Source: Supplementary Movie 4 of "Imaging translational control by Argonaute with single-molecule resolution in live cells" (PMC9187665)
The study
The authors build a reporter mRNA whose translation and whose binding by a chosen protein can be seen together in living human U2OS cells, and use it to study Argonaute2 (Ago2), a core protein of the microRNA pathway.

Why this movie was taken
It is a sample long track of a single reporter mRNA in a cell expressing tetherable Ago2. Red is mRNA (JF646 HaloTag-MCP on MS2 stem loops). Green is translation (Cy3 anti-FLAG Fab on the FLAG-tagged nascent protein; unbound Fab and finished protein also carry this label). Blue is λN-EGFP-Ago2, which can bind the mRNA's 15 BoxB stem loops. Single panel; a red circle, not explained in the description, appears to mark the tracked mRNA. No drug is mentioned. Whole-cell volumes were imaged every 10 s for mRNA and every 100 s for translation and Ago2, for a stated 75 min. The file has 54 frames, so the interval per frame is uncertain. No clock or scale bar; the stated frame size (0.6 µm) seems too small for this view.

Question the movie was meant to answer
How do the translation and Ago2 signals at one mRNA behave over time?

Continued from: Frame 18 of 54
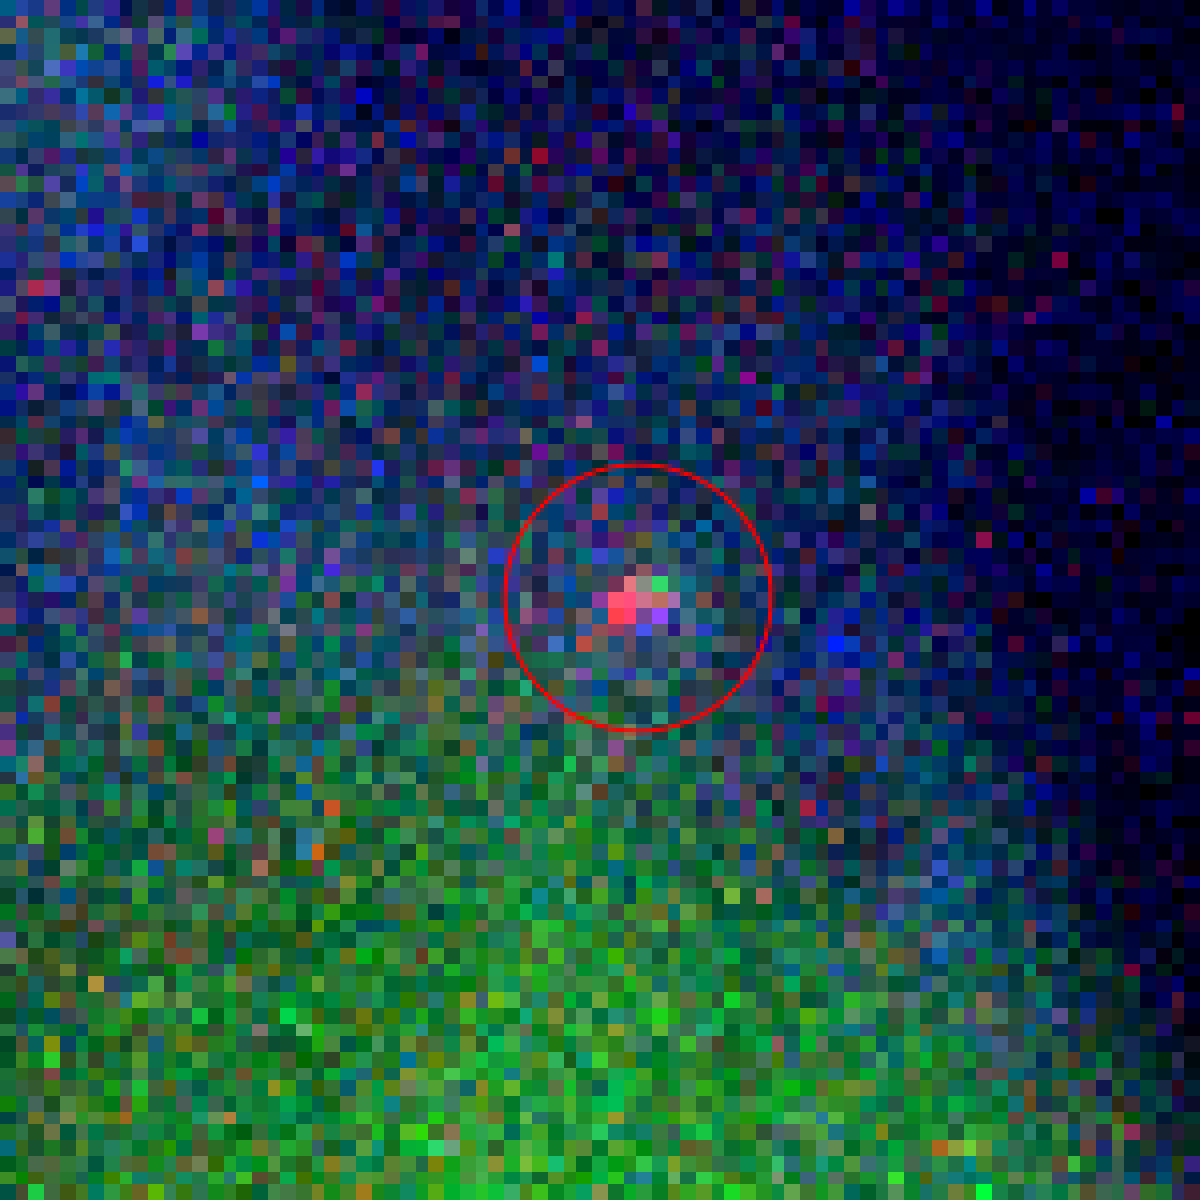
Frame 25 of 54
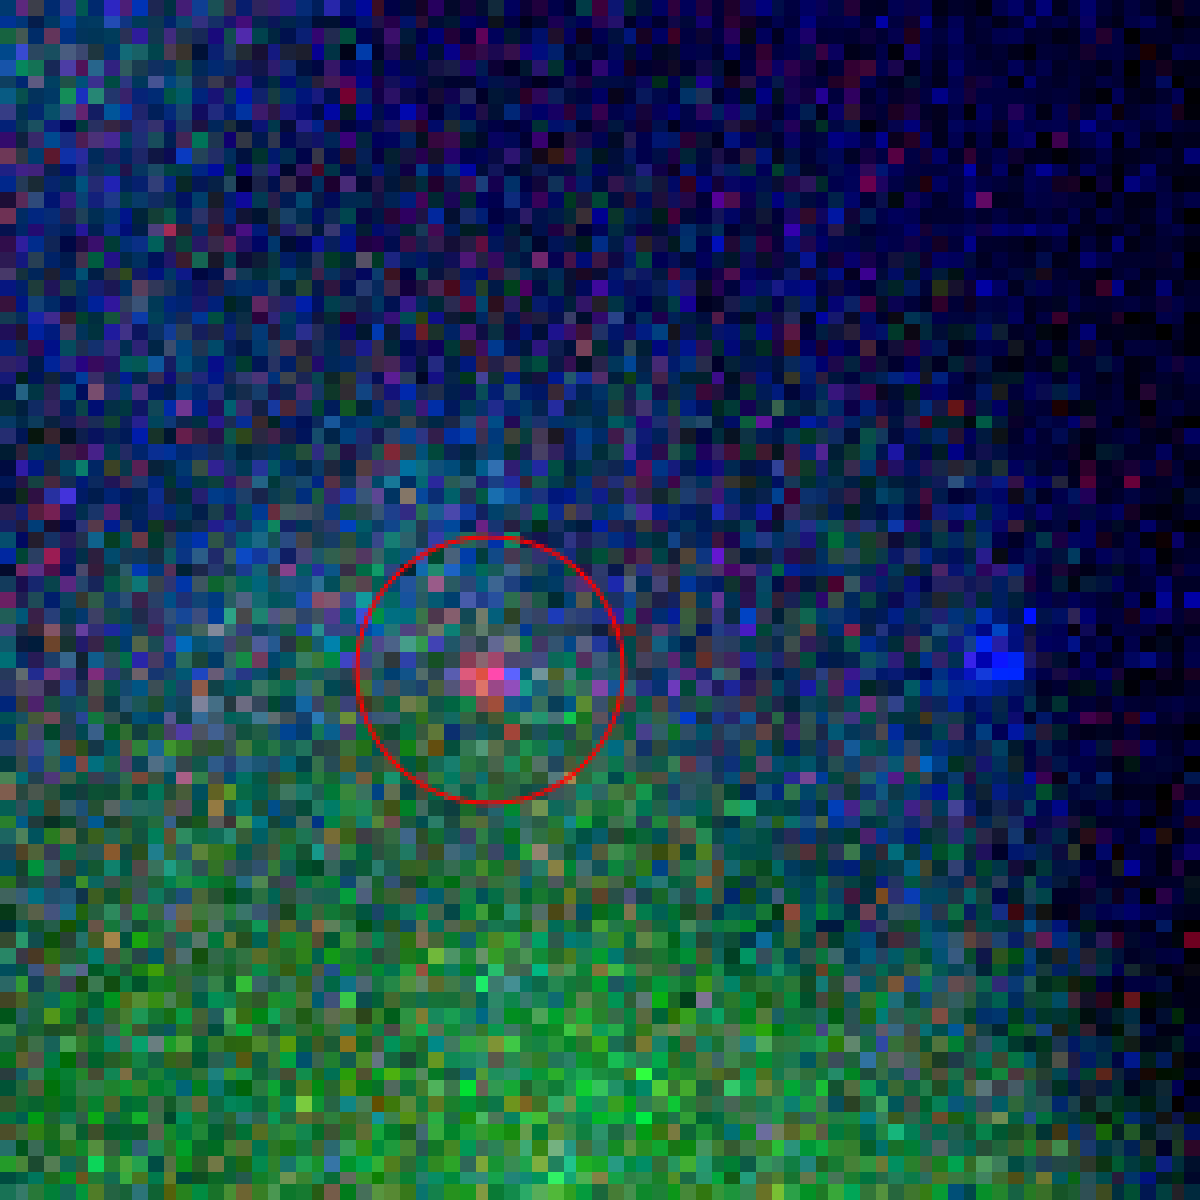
The reporter mRNA now carries a modest Ago2 load of its own, while its translation signal is lost. The bright Ago2 focus comes close as the mRNA swings toward the cell edge, but it stays distinct. The two then separate widely as the mRNA runs inward and the focus moves outward. This favours a separate Ago2 body, perhaps a P-body, over a complex tethered to this mRNA. Meanwhile, a weaker Ago2 signal coincides with the mRNA after the inward move, fades, and is there again in the last two frames, as expected if some λN-Ago2 occupies BoxB loops. Its edge-facing displacement matches the one Fab had when the mRNA was well translated, so it is probably a channel shift rather than a real gap.

No distinct Fab peak remains on the mRNA in these seven frames. The absence is clear even when the mRNA lies near the cell edge, where Fab background is low, so masking does not explain it there; after the inward move a faint residue could be hidden. This completes the gradual decline of the preceding frames, and most ribosomes have probably left. The order, Ago2 on the mRNA and then translation lost, fits Ago2-driven repression without proving it. The MCP signal persists, so the RNA has not been lost.

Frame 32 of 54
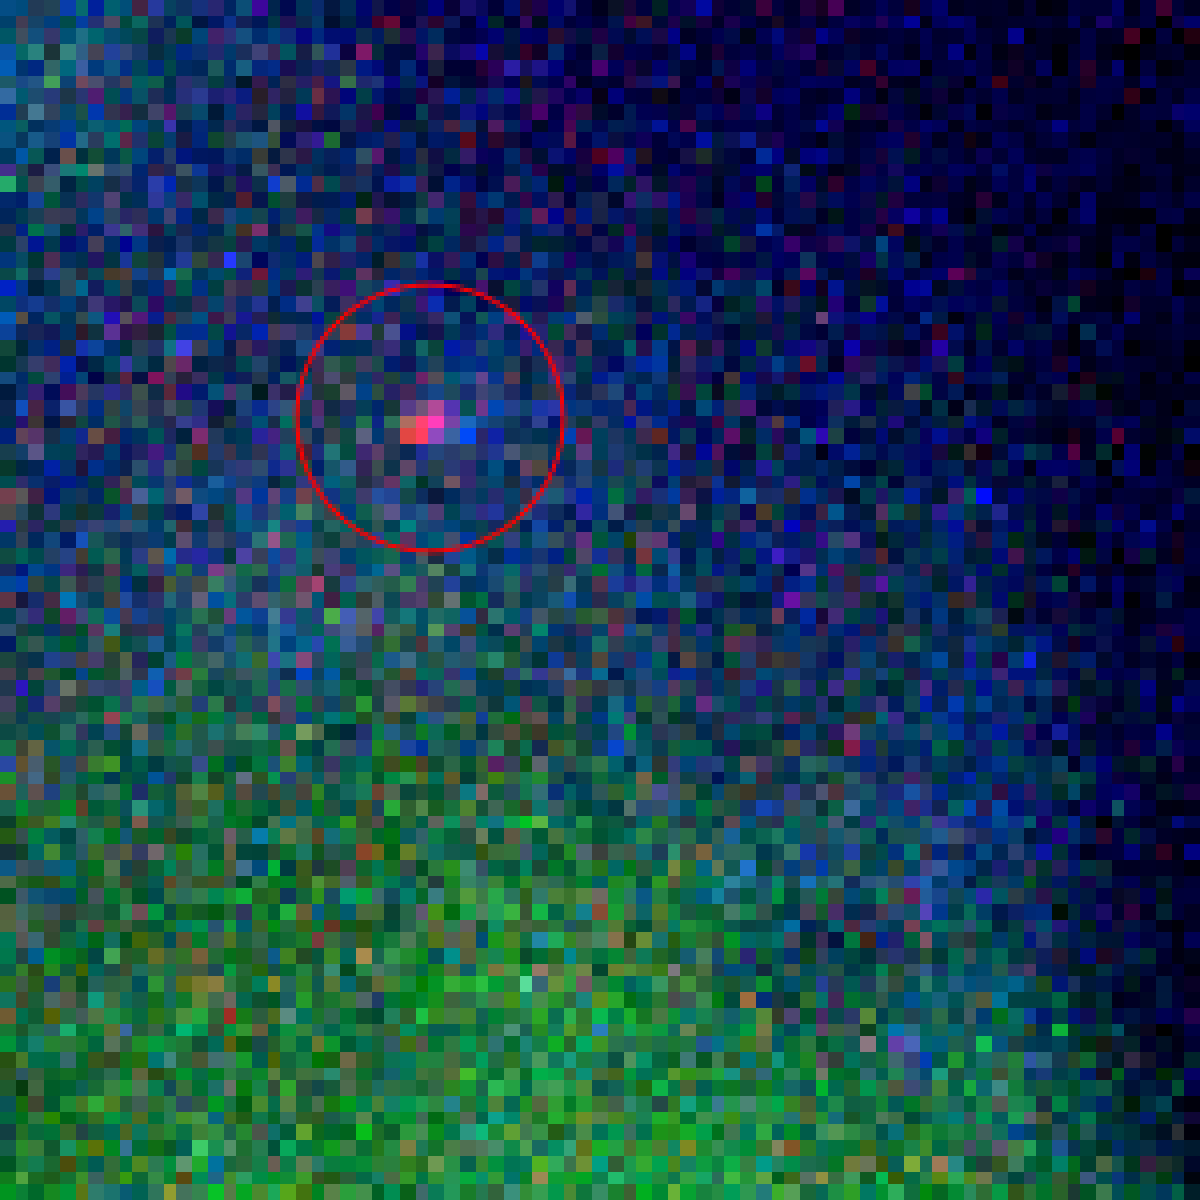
The reporter mRNA is weakly translated or silent, and Ago2 stays on or near it, though not all of that Ago2 need be tethered. An Ago2 patch keeps to one small area for most of the interval while the mRNA moves about it. The two coincide at times and lie clearly apart at others, on either side of the mRNA. The mRNA then makes a large sideways and outward move, after which Ago2 signal again coincides with it and no focus remains where the patch had been. The last step suggests Ago2 travelling with the RNA through occupied BoxB loops; the changing gaps before it suggest a neighbouring Ago2 particle or motion between exposures. The MCP spot lies outside its tracking marker one frame before the move, so the identity of the RNA across it is slightly less certain.

Faint Fab signal midway, at most about a quarter of the early peak height and spread over a locally brighter patch of cytoplasm, could be brief translation, but no distinct Fab peak remains at the end. The mRNA now lies farther from the probable nucleus, where Fab background is lower, so masking explains the loss less well than before. Fewer ribosomes are therefore likely, consistent with Ago2 repression but not proof of it; spontaneous pausing remains possible. Persistent MCP signal argues against complete decay.

The separate Ago2 focus near the cell edge survives most of the interval, then disappears, perhaps by dispersing or leaving the imaged region, without the mRNA losing its own Ago2 signal.

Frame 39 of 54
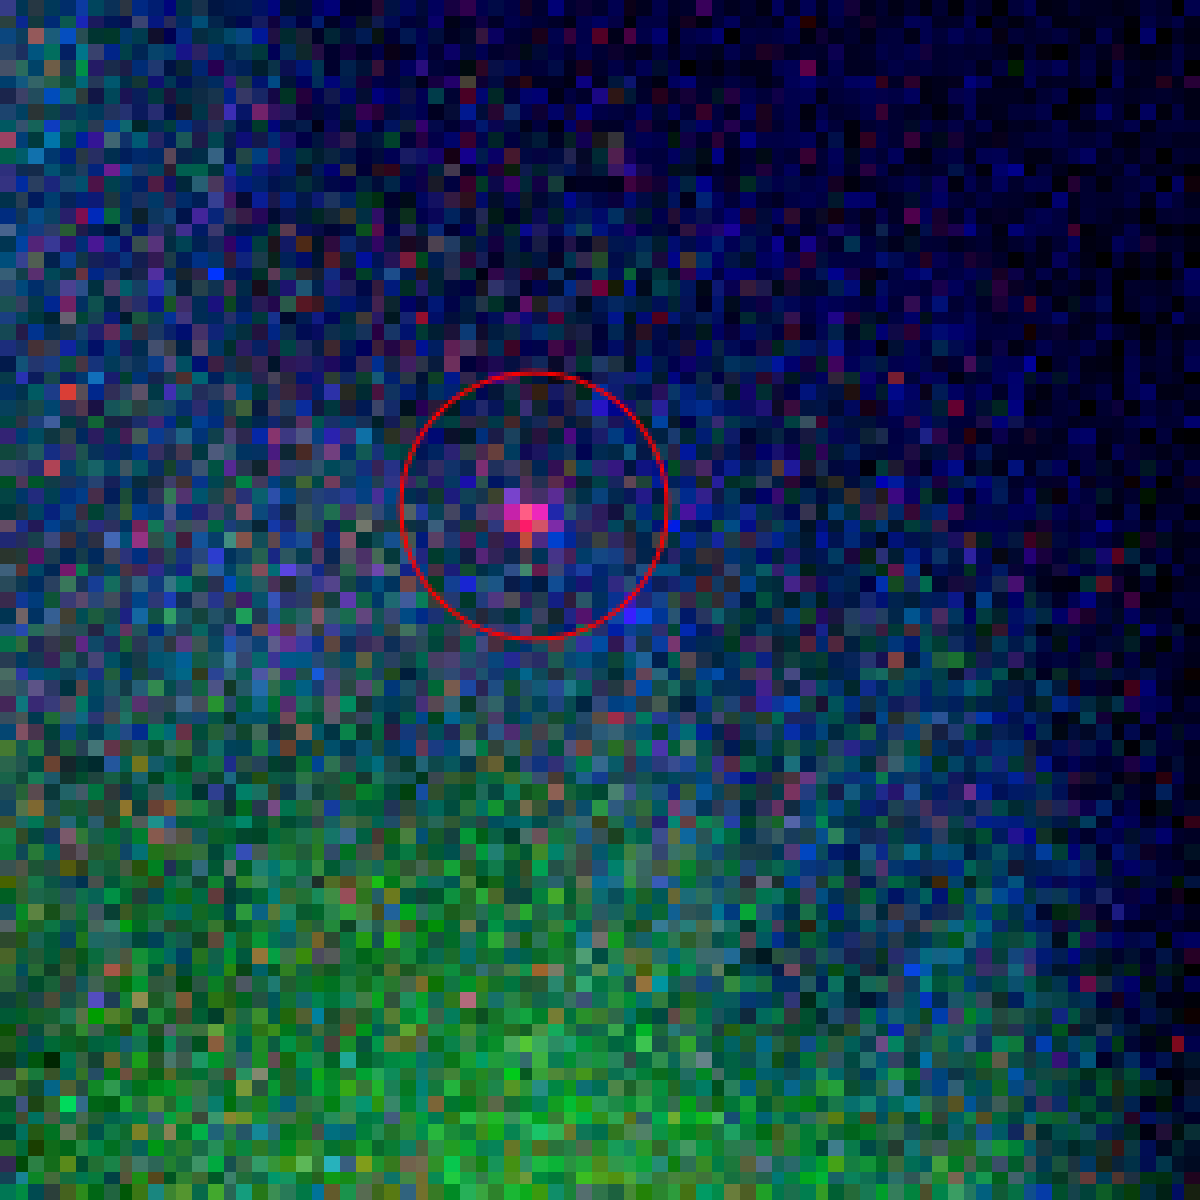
The reporter mRNA is in a prolonged silent or very weakly translated state. No distinct Fab peak accompanies the MCP spot over another 9 to 12 minutes, even where Fab background is low. An earlier ribosome load would have been replaced by now if initiation were normal, so initiation has probably fallen.

λN-Ago2 signal on the RNA is intermittent. It is undetectable in the first three frames, including when the RNA makes a large inward jump, then coincides with the RNA afterwards and again at the end. This fits low BoxB occupancy near the detection limit, with exchange of Ago2 possible, better than a steady load. Silence despite fluctuating Ago2 is compatible with repression but does not establish it.

A distinct Ago2 focus without MCP sits for several frames close to the place where the RNA and an Ago2 patch had been near each other before the RNA moved off. It may be a resident Ago2 body that the RNA had been passing, or Ago2 left behind by it; it is not at the cell-edge site where the earlier bright focus vanished. Another focus then appears on the other side of the RNA and comes close by the end.

The RNA takes larger steps than early in the movie, as might follow polysome loss, although a brief tracking switch is possible. Its MCP signal dims and recovers, so this is not decay.

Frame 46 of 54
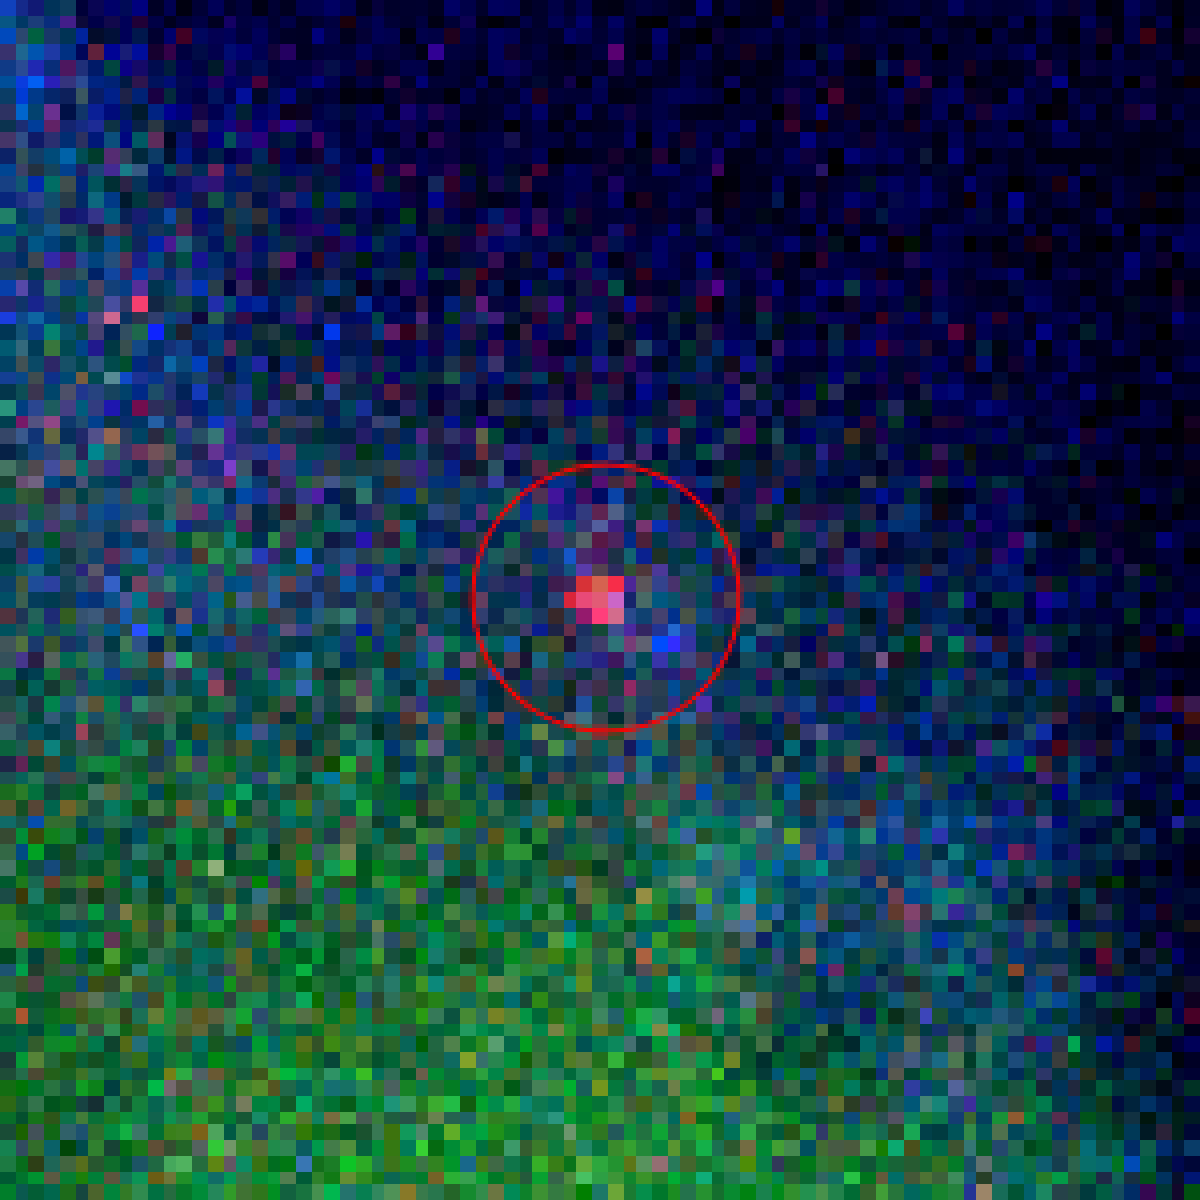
The reporter mRNA stays silent or very weakly translated, and it now lingers beside a separate Ago2 body without visibly joining it. For another 9 to 12 minutes no distinct Fab peak returns. The pale tint within the MCP spot now is no stronger than earlier flicker, so renewed initiation is not shown.

The Ago2 focus persists throughout on one side of the mRNA, with no lasting MCP partner, and barely moves. The RNA shifts in small steps and ends somewhat closer, but a gap remains. This looks more like two neighbours in the same patch of cytoplasm than binding. The focus could be a P-body, where repressed mRNAs can gather in other work, but no docking is seen. Weaker λN-Ago2 signal still comes and goes at the RNA itself, compatible with low BoxB occupancy.

These small steps, with translation still undetected, weaken my suggestion that polysome loss caused the earlier large movements. The MCP signal remains strong, so silencing has not yet led to visible decay.

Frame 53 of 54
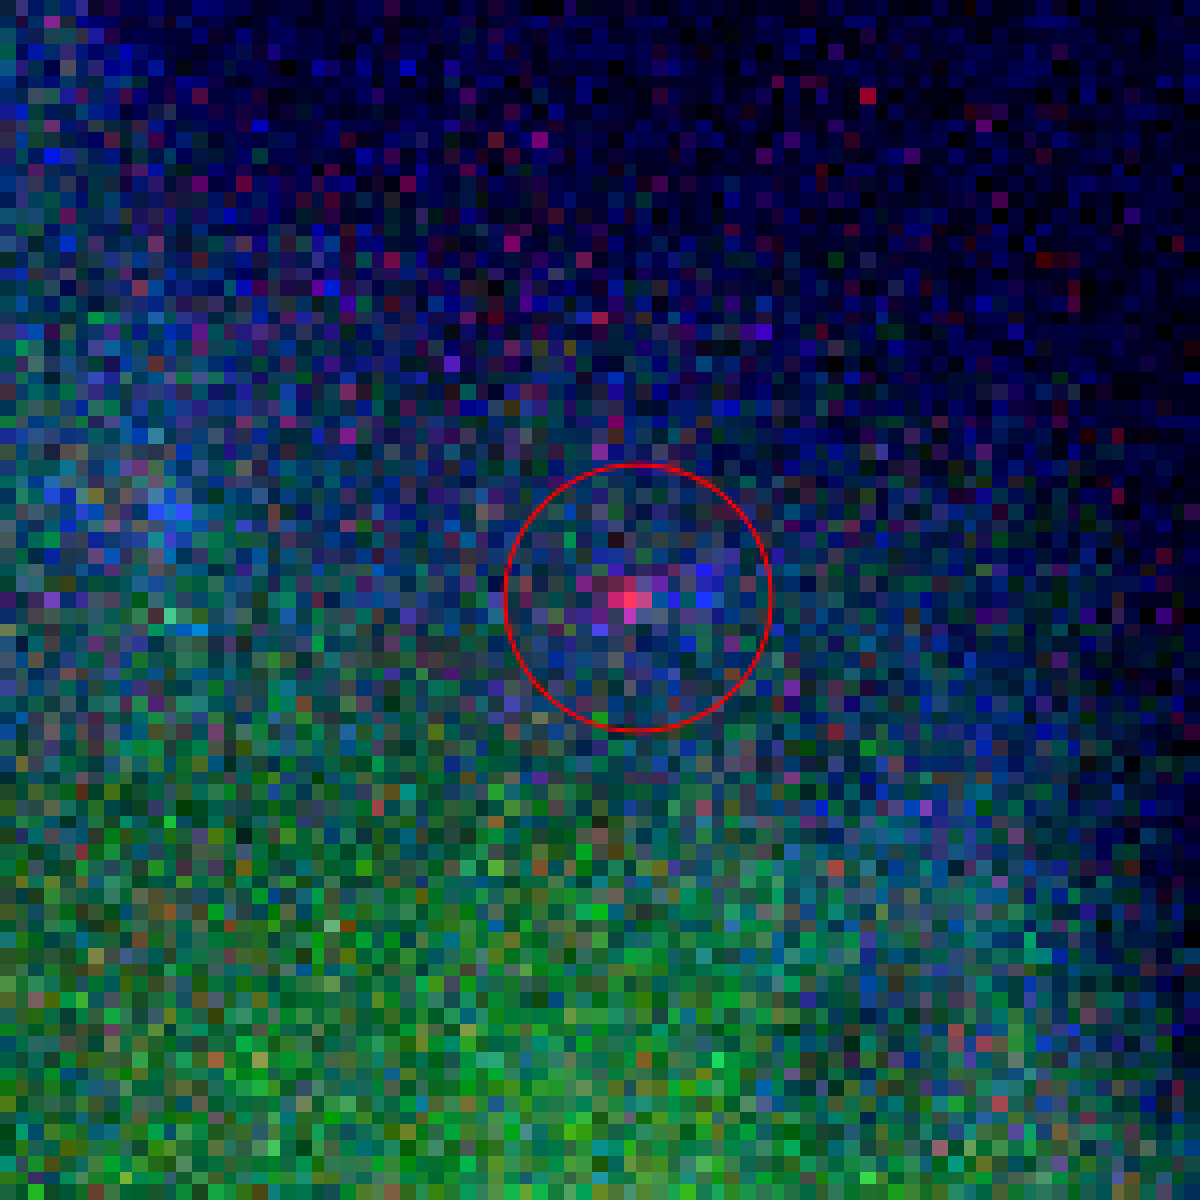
The reporter mRNA remains silent or very weakly translated, staying near the same Ago2 body without merging with it. No distinct Fab peak returns, so the low-translation state has now lasted about two-thirds of the movie.

The mRNA first shifts away from the Ago2 focus, more than doubling their separation, then drifts back while the focus stays comparatively still. This independent movement supports my reading of neighbours rather than one stable complex. Ago2 on the mRNA itself is near background through most of these frames. The weak signal near the end lies between the mRNA and the neighbouring focus, so spill from that focus could explain it as well as low BoxB occupancy or a brief contact. Ago2 haze in the surrounding cytoplasm and the neighbouring focus remain bright enough to see, so bleaching alone does not explain the weaker signal on the mRNA. Silencing therefore seems to continue when little Ago2 can be detected on this molecule, although a few copies could escape detection.

The MCP spot dims, recovers and dims again. Movement out of focus or noise could cause this, as could photobleaching, loss of MCP or the start of RNA decay. The spot has dimmed and recovered before, so decay is not established. Overall, Ago2 association with lost translation fits repression, but one fluctuating track cannot prove cause.

